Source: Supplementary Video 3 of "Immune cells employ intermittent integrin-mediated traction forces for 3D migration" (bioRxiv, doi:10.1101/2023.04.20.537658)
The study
The authors film immune cells in human amniotic membrane tissue and in reconstituted collagen gels, track the cells, and measure any deformation of the surrounding matrix.

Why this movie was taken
It is one of three movies of NK92 cells (a human natural killer cell line, no drug treatment) in the tissue. The membrane lies epithelial side down and the cells were seeded on its fibrous extracellular matrix layer. Left panel: confocal reflection, where matrix fibres appear bright, with calcein-stained NK92 cells as a red overlay. Right panel: transmission image of the same field. The paper does not identify the other bright or round bodies. A single z-plane was imaged every 30 s at 37 °C; the printed clock (h:min:s) runs from 00:00:00 to 00:39:30. Scale bar 20 µm. In the last frame parts of both panels are black or dim; the paper does not explain this.

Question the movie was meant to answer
How do NK92 cells behave in this tissue, in position and shape, and does the matrix around them change over time or not?

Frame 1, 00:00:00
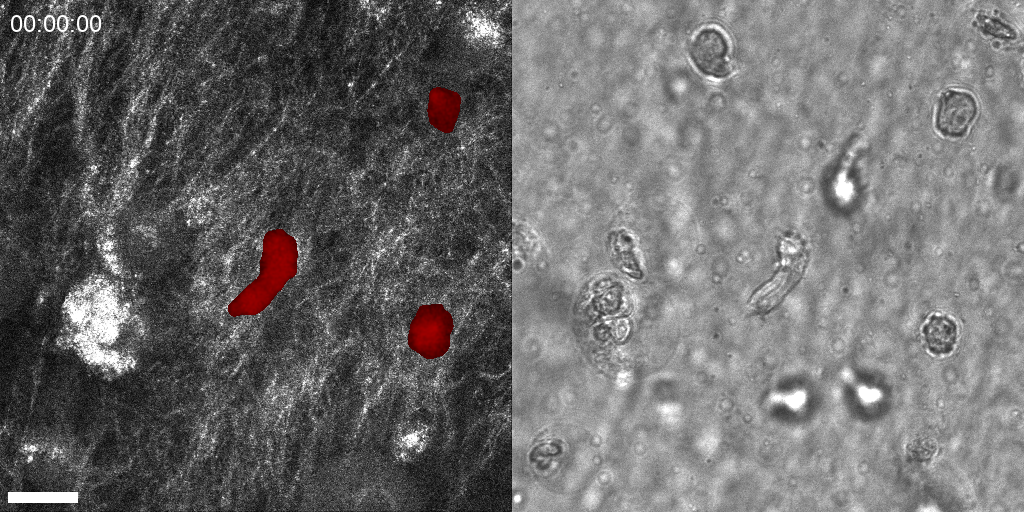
NK92 cells, a human natural killer line, are sitting in the collagen-rich stroma of amniotic membrane, a natural meshwork they must move through or remain lodged in. Killer lymphocytes have to search tissue to find targets. In other 3D matrices, lymphocytes usually do this in an amoeboid way: actin flow and myosin contraction drive shape changes, and the cell squeezes through gaps with weak adhesion. Mesenchymal cells such as fibroblasts instead grip and pull fibres. Filming cells and fibres together tests whether NK92 cells move, and whether they push, pull or leave the matrix unaltered.

The three calcein-stained cells retain dye, so their membranes are probably intact, and they already differ in shape. Two are compact, roughly 10–15 µm across. The third is bent and polarised, about 30 µm long and 10 µm wide, with a broad granular end and a tapered end bearing fine projections; that suggests motility, but one frame cannot say which end leads. The fibres form a fine network, aligned in places, with no obvious gathering around this cell, though without an earlier reference existing strain cannot be excluded. The unstained bodies, including the cluster over the strongly reflecting mass, could be resident stromal cells, unlabelled NK92 cells or dead cells.

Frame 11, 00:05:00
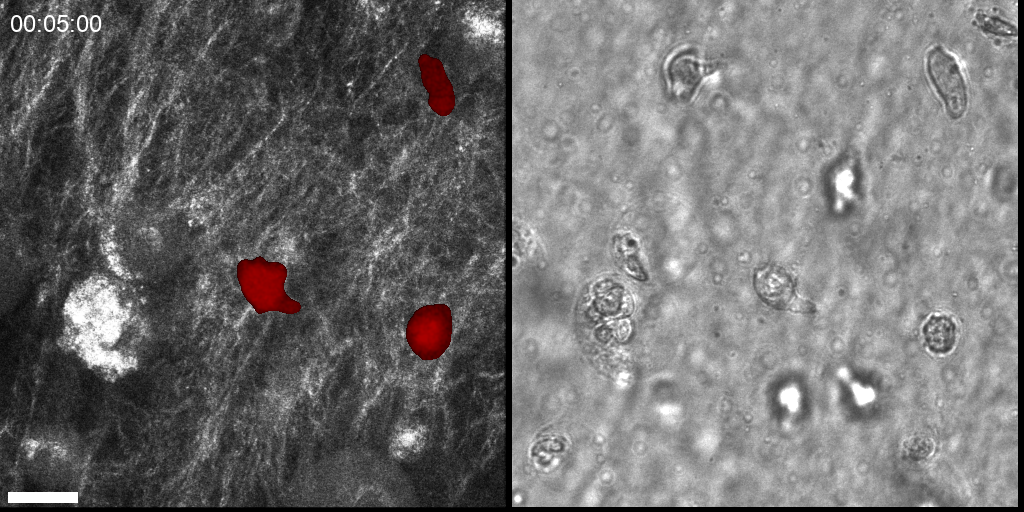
The central NK92 cell opens the movie by pulling on its matrix, then remodels its whole body while making little headway. From 0:00 to 1:30 fibres on several sides move toward it, by about 1 µm at distances of 10–20 µm, as its granular end shrinks and the opposite end advances; that supports the granular end being a uropod. From 2:00 to 3:30 fibres shift back outward, and a weaker inward pull follows by 5:00. So this cell grips the meshwork at least briefly; myosin contraction acting through adhesions is the probable cause, though not reported here. After advancing nearly 10 µm its front splits, the cell becomes several-pointed by about 3:30–4:00, and it ends compact with one tail on a new axis, only 3–4 µm from its start. Probably protrusions are probing gaps while contraction retracts the losers.

The upper compact cell shows successful polarisation: it extends one narrow projection from about 1:30, elongates behind it, and shifts roughly 7 µm, without measurable fibre pull. The third stained cell stays rounded and in place.

One unstained cell forms a tail and moves about 10 µm, so at least that body is alive; it could be an unlabelled NK92 or a resident immune cell.

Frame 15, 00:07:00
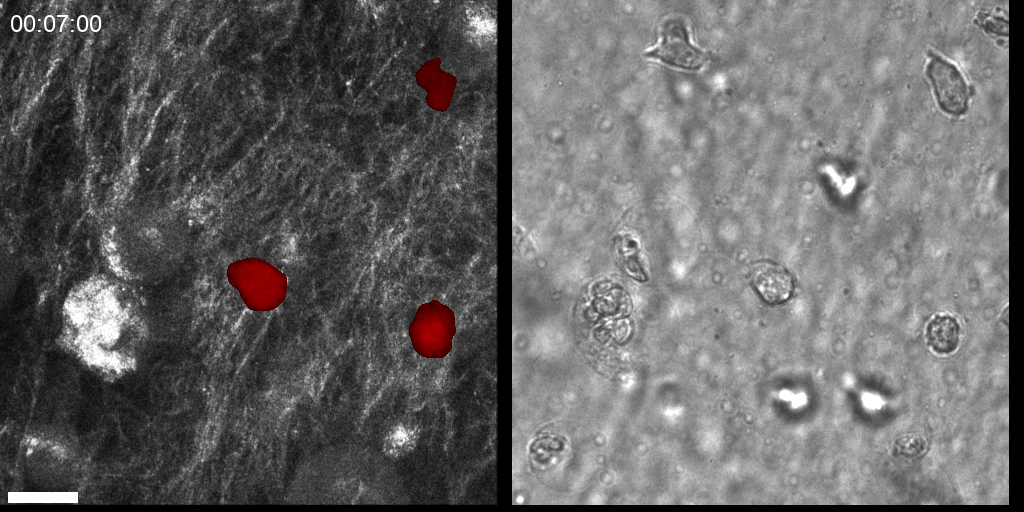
The central NK92 cell resets its polarity rather than travelling. Its tail is withdrawn within 30 s, it stays compact for about a minute, then bulges broadly on the side opposite the lost tail by 7:00, for a net shift of only about 2 µm. The tail was probably a rear pulled in by myosin contraction. Fibres around the cell shift slightly outward, about 0.3 µm on average, which could be elastic recovery as it lets go of its earlier grip; but fibres over much of the field drift at the same time, so recoil is not established.

The upper stained cell stops advancing but keeps changing outline; its calcein profile narrows to a waist and becomes lobed. That could mean squeezing through a gap, or parts of the cell leaving the plane. The rounded cell stays in place.

The motile unstained cell reshapes into a three-pointed form and moves about 7 µm in 2 min. A lower unstained body creeps 2–3 µm with its bright reflection, so that reflection probably belongs to a cell, not matrix. Two refractile bodies change shape while their neighbours do not, so they are probably living cells out of focus.

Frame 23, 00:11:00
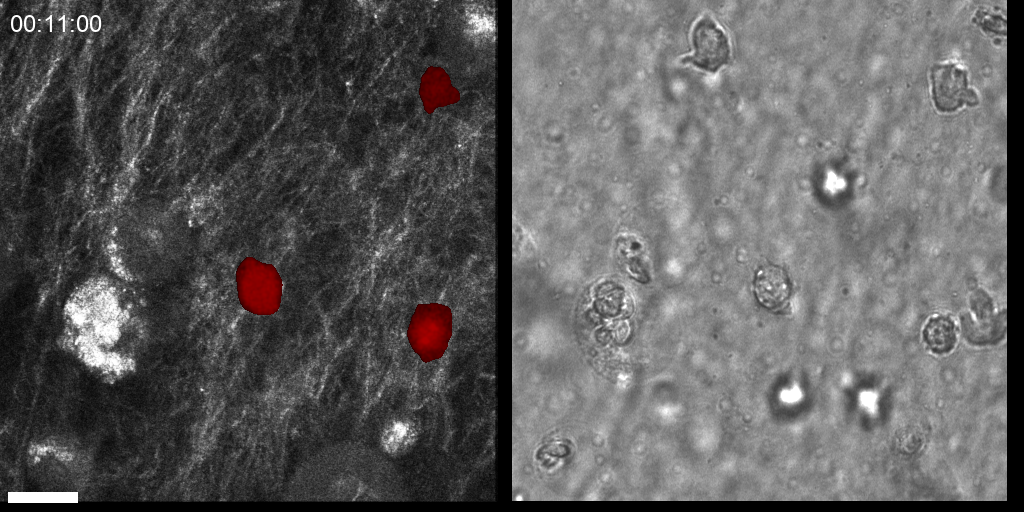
A mobile cell enters the field and meets the rounded NK92 cell, which is drawn toward it and springs back without polarising or following. The newcomer arrives as a pointed tip at 7:30 and lies close against it by 8:30–9:30. Between 7:00 and 9:30 the rounded cell shifts about 5 µm toward the newcomer, and fibres on its far side move the same way by up to 0.9 µm; by 11:00 both have returned. The newcomer is therefore probably pulling on the shared meshwork, or on the rounded cell itself, then letting go, while the rounded cell sits in an elastic hold. It becomes lobed and crescent-shaped, still beside its neighbour at 11:00. Calcein appears to bridge them from 8:30 to 9:30, but transmission shows two outlines, so the newcomer is probably a stained cell whose signal merges with its neighbour's; dye transfer is not established.

The central NK92 cell abandons its broad bulge, extends short spikes around 9:00–9:30 and retracts them, with almost no net movement. The upper stained cell exchanges its waist for a side protrusion without advancing. The motile unstained cell gathers behind a leading body, trails a tail and partly reverses, gaining about 10 µm. All three refractile bodies now reshape, strengthening the case that they are alive.

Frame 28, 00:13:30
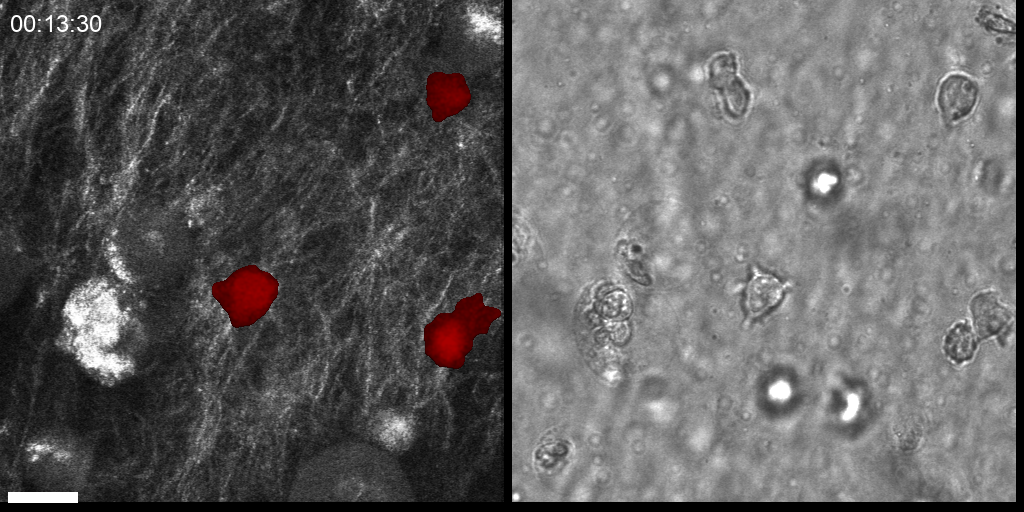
The rounded NK92 cell is displaced a second time by its contact with the newcomer, so it is held loosely rather than fixed. It shifts about 5 µm within 30 s as the newcomer reshapes and sends a process onto it, then moves toward the newcomer by 12:00 and stays attached. It never forms a clear front or tail, so it was probably pushed and then tugged passively, though weak self-propulsion remains possible. The newcomer now has its own, dimmer calcein profile from 12:00, strengthening the view that it is a stained cell; dye transfer remains unproven.

The central NK92 cell breaks symmetry after a minute of quiescence: a lobe advances at 12:30, the body stretches to 20 µm or so by 13:00, then recoils into a spiky form, gaining only 4–5 µm.

The motile unstained cell moves about 12 µm, twice acquiring an hourglass waist, consistent with squeezing through gaps. Fibres around these cells show no inward pull beyond the general drift of the network, so this spell of movement looks low in traction.

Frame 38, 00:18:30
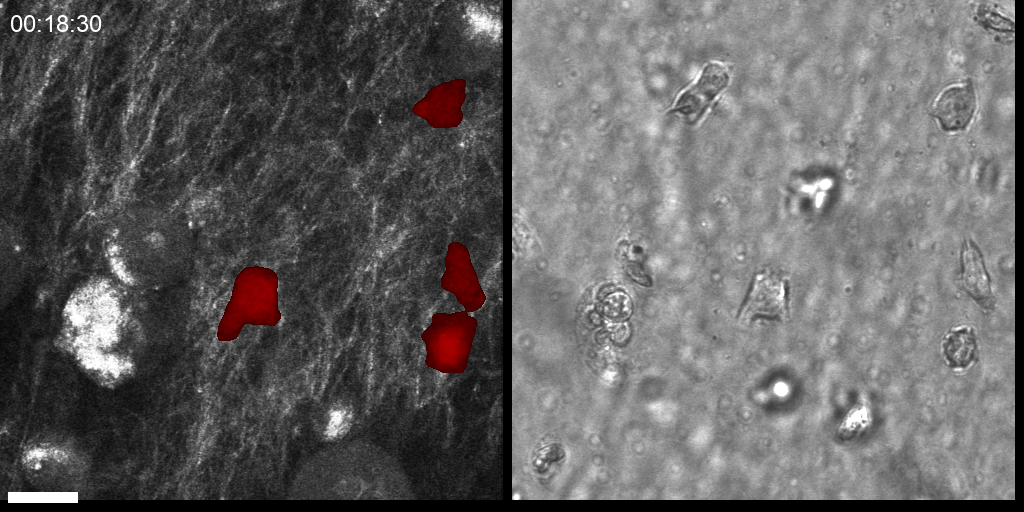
The newcomer peels off the rounded NK92 cell, and the rounded cell springs back as it is released. Until 15:30 the pair stays in contact and the rounded cell is carried about 3 µm farther toward its partner, while nearby fibres creep up to about 0.5 µm the same way. By 17:00 transmission shows a gap between them, and the rounded cell recoils about 3 µm within 30 s. That suggests the newcomer was adhering to it and pulling. Their roughly eight-minute contact ends without the rounded cell polarising, following or losing calcein, so there is no sign of lysis. The newcomer straightens into a spindle about 20 µm long and shifts about 10 µm. At 17:00 its calcein profile vanishes although its outline is sharp, so its earlier disappearance may have been dim dye below the display threshold; the calcein links later in the interval are probably merged profiles, since the outlines stay apart.

A lower unstained cell glides about 15 µm by 16:00, then stops over a refractile body; its reflection travels with it, confirming a cellular source. The motile unstained cell bends, backtracks and gains about 8 µm.

The central NK92 cell stretches, rounds up and extends new tails, yet nets only about 2 µm, probably because competing protrusions never settle into one front. Fibres around it show no inward pull.

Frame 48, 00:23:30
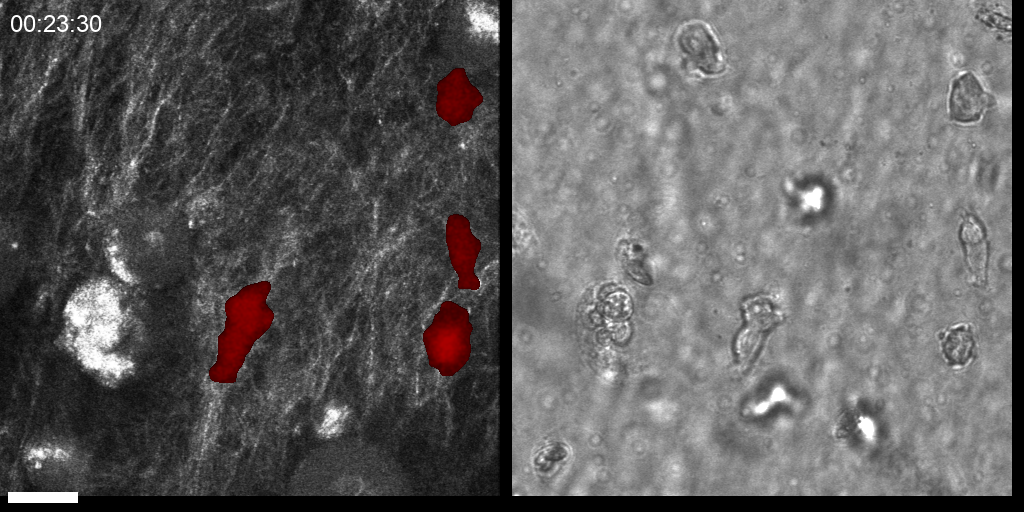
The central NK92 cell finally sustains one axis of polarity, so reshaping becomes travel. From 20:00 its lower process lengthens and bends, and a lobe advances there at 22:00. By 23:30 the cell spans roughly 30 µm and its centre has moved about 9 µm, the spiky, granular end lagging. The lower projection at 18:30, which I called a tail, was therefore probably an early front. The new axis roughly follows local fibres, so contact guidance is plausible but not shown. Fibres around this cell show no net pull as it elongates.

The newcomer, by contrast, tugs on its surroundings. Its calcein profile merges with the rounded cell's at 19:30 and separates by 20:00; it ends about 7 µm farther away, pointed end first with a trailing process. Between 19:30 and 22:30 fibres by its front move about 1 µm toward it, and a strand meeting its trailing end is drawn nearly 2 µm toward it by 22:00, then slips back by 23:00. Probably front and rear both adhere while the body contracts. The rounded cell again fails to follow.

The upper stained cell extends and withdraws a side protrusion, gaining 4–5 µm. The motile unstained cell pauses until 21:00, then covers about 10 µm.

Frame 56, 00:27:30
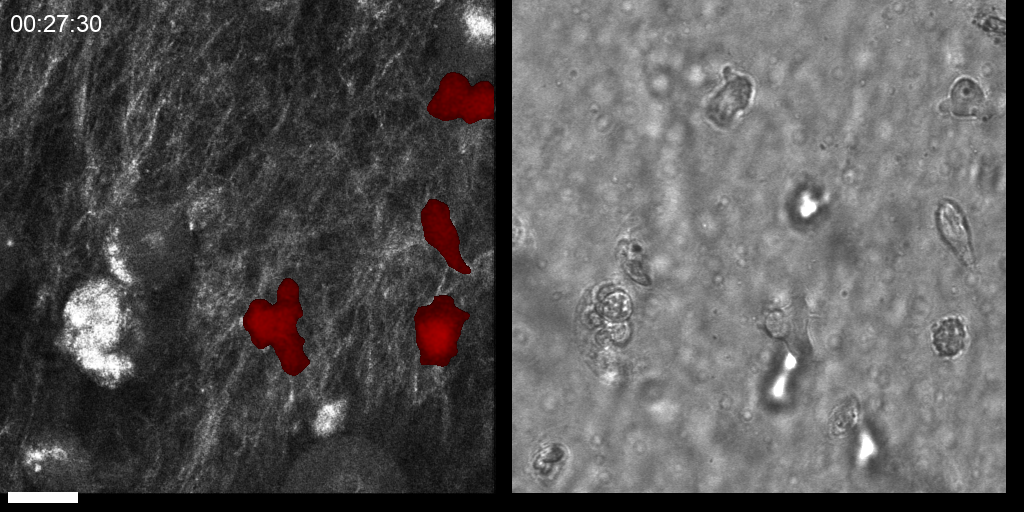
The newcomer makes the strongest pull on the matrix so far. From 24:00 fibres on both sides of it are drawn in; by 26:30–27:00 those on its flank have moved about 2 µm toward it, with displacement detectable roughly 20 µm away. A fibre bundle bends into a line aimed at its body, and a strand tapers onto its tail. It meanwhile crawls only 6–7 µm, teardrop-shaped with its broad end leading. The outline is amoeboid, but the cell is clearly gripping collagen, probably contracting to free its rear or pull its body through a gap. In the last 30 s the fibres begin to ease back.

The rounded cell is carried nearly 4 µm during this pull, mostly from 26:00, with no front or tail of its own; it probably moves with the strained network.

The central NK92 cell gives up its sustained axis and travels sideways. Its lower process shortens by 24:00, a differently angled one replaces it by 25:00, and the cell forks from 26:00 into thin arms. Its centre moves about 10 µm, partly across local fibres, weakening my contact-guidance suggestion. The arms are probably rival fronts probing separate gaps; fibres around it show no comparable pull.

From 27:00 the upper cell's calcein extends toward the field edge beyond its clear outline. The motile unstained cell covers nearly 20 µm between 25:00 and 27:00 without detectable fibre pull.

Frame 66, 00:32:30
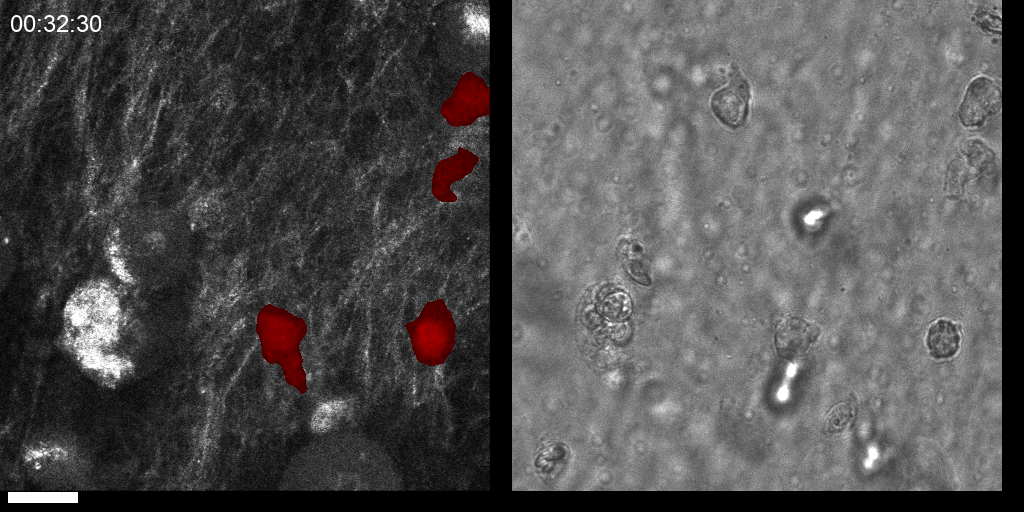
The newcomer lets go of the matrix and speeds up, becoming the most effective migrant. Between 27:30 and 29:00 the fibres it had drawn in spring back, and most of their displacement is gone by 30:00; the strand at its tail parts from the cell by 28:00–28:30. Its speed rises from about 2 µm/min while pulling to about 4.5 µm/min from 27:30 to 30:00. Releasing a stuck rear is the probable cause. It covers about 17 µm, steadily until 31:00, then forks, slows and bends into a C-shaped calcein profile near the upper stained cell, where a weaker inward fibre shift begins. Rival fronts may cost it direction, or it may be meeting that neighbour.

The rounded cell shifts another 2 µm by 29:00 as the network relaxes and settles within about 1.5 µm of where the movie began, as if its pocket had recoiled.

The central cell returns to reshaping with little travel. Its fork resolves when its bulk moves into one arm at 29:00. A blunt lobe extends at 30:00 but is withdrawn by 31:00, and a new calcein process appears at 32:30, for a net shift of only about 5 µm.

The upper stained cell's outline stretches to the field edge from 28:30, so its earlier calcein extension was probably its own process. The motile unstained cell cycles through star and two-lobed shapes but stays in place.

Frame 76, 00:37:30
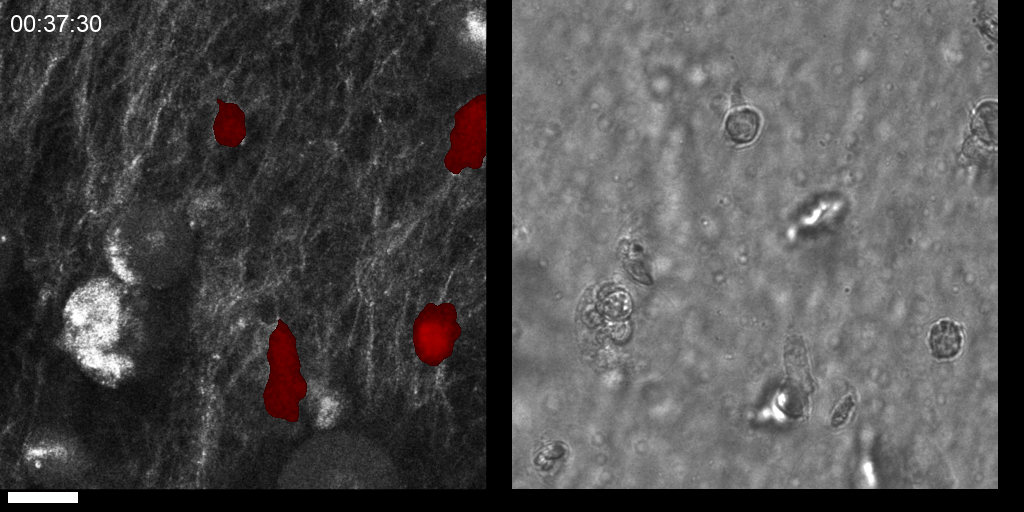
The central NK92 cell recovers from competing protrusions and shifts about 9 µm. Its calcein-filled process swells into a side lobe by 33:30, but the cell contracts to an oval by 35:00. A new process then advances, a waist forms at 36:30, and by 37:30 most of the body lies in the lower end of a nearly 30 µm cell with a thin rear. Probably the nucleus has followed the winning front through a gap. Fibres show no inward pull on this cell.

The motile "unstained" cell gains a calcein profile at 37:30 as it rounds up, so my label was probably wrong: it is likely a dim NK92 cell crossing the display threshold. Its body swings around a persistent tail, gaining about 7 µm.

The newcomer meets the upper cell from 33:00, when both outlines and calcein profiles touch, and its tip pulls on the matrix again. A strand ending at the tip straightens and sharpens, and fibres along it move 0.7–0.9 µm toward the pair by 34:30, then partly relax by 36:00. From 36:30 fibres just below the pair are drawn toward it once more. Focus change alone would not produce this directed motion, although it may add to the sharpening; which cell pulls later is unclear. The rounded cell extends and withdraws a small protrusion in place.

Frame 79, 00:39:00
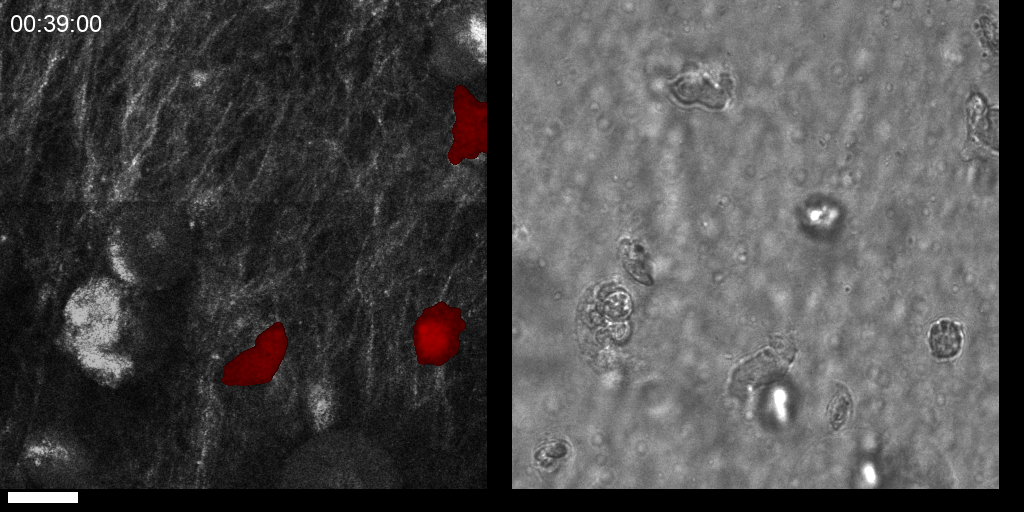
The central NK92 cell again replaces one front with another, and this time the switch carries its body about 9 µm in 90 s. A side lobe appears by 38:00, making the cell Y-shaped, and broadens by 38:30 while the lower end shrinks. By 39:00 that end is gone and the cell is one oblique body, its old rear almost in place. The lower front I judged the winner therefore lost; probably actin growth shifted to the lobe while myosin contraction emptied the older arm.

The dim motile cell uncurls from its rounded form, becomes branched and then two-lobed, and moves about 15 µm. Its calcein profile disappears by 38:30 although its outline stays sharp, supporting a threshold effect rather than dye loss. Fibres around both moving cells show no inward pull, so these quick front switches again need little traction.

The merged NK92 cells at the field edge do the opposite: they hardly travel, but fibres just below them continue to be drawn in, reaching about 1.3 µm since 36:30, while the calcein profile becomes more jagged. Pulling and travelling are thus separated here between neighbouring cells. The rounded cell stays put. The straight-edged dimming across the lower matrix is an imaging effect, not fibre loss.

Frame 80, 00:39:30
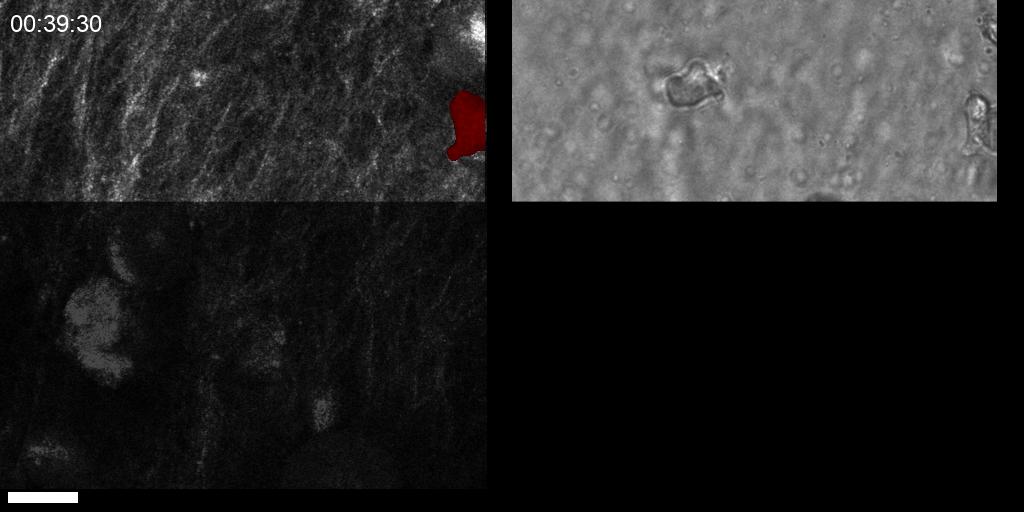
The dim motile cell is still reshaping in the last interval. Its two-lobed body gathers into a broad, bulging mass, and the opposite end shortens to a ragged, spiky remnant, for a shift of only about 2 µm. That end is probably a rear being pulled in by myosin contraction, though one interval cannot show which way the cell will go. The NK92 cells merged at the field edge smooth their outline slightly and stay put.

The central and rounded cells cannot be followed, because the lower field was probably not fully acquired; their missing calcein is not evidence of lysis. A faint granular reflection remains where the central cell lay, probably the cell itself.

Fibres in the intact upper region keep their general pattern, but those just below the merged pair lie too close to the unacquired area to show whether the last pull is released. Over the whole movie, these cells reshape constantly and travel in bursts. Much of that movement leaves fibres unmoved, fitting low-traction amoeboid migration, but it is interrupted by pulls lasting a minute or a few, in which fibres move about 1–2 µm toward a cell and mostly spring back. Small or axial strains could still escape a single plane.

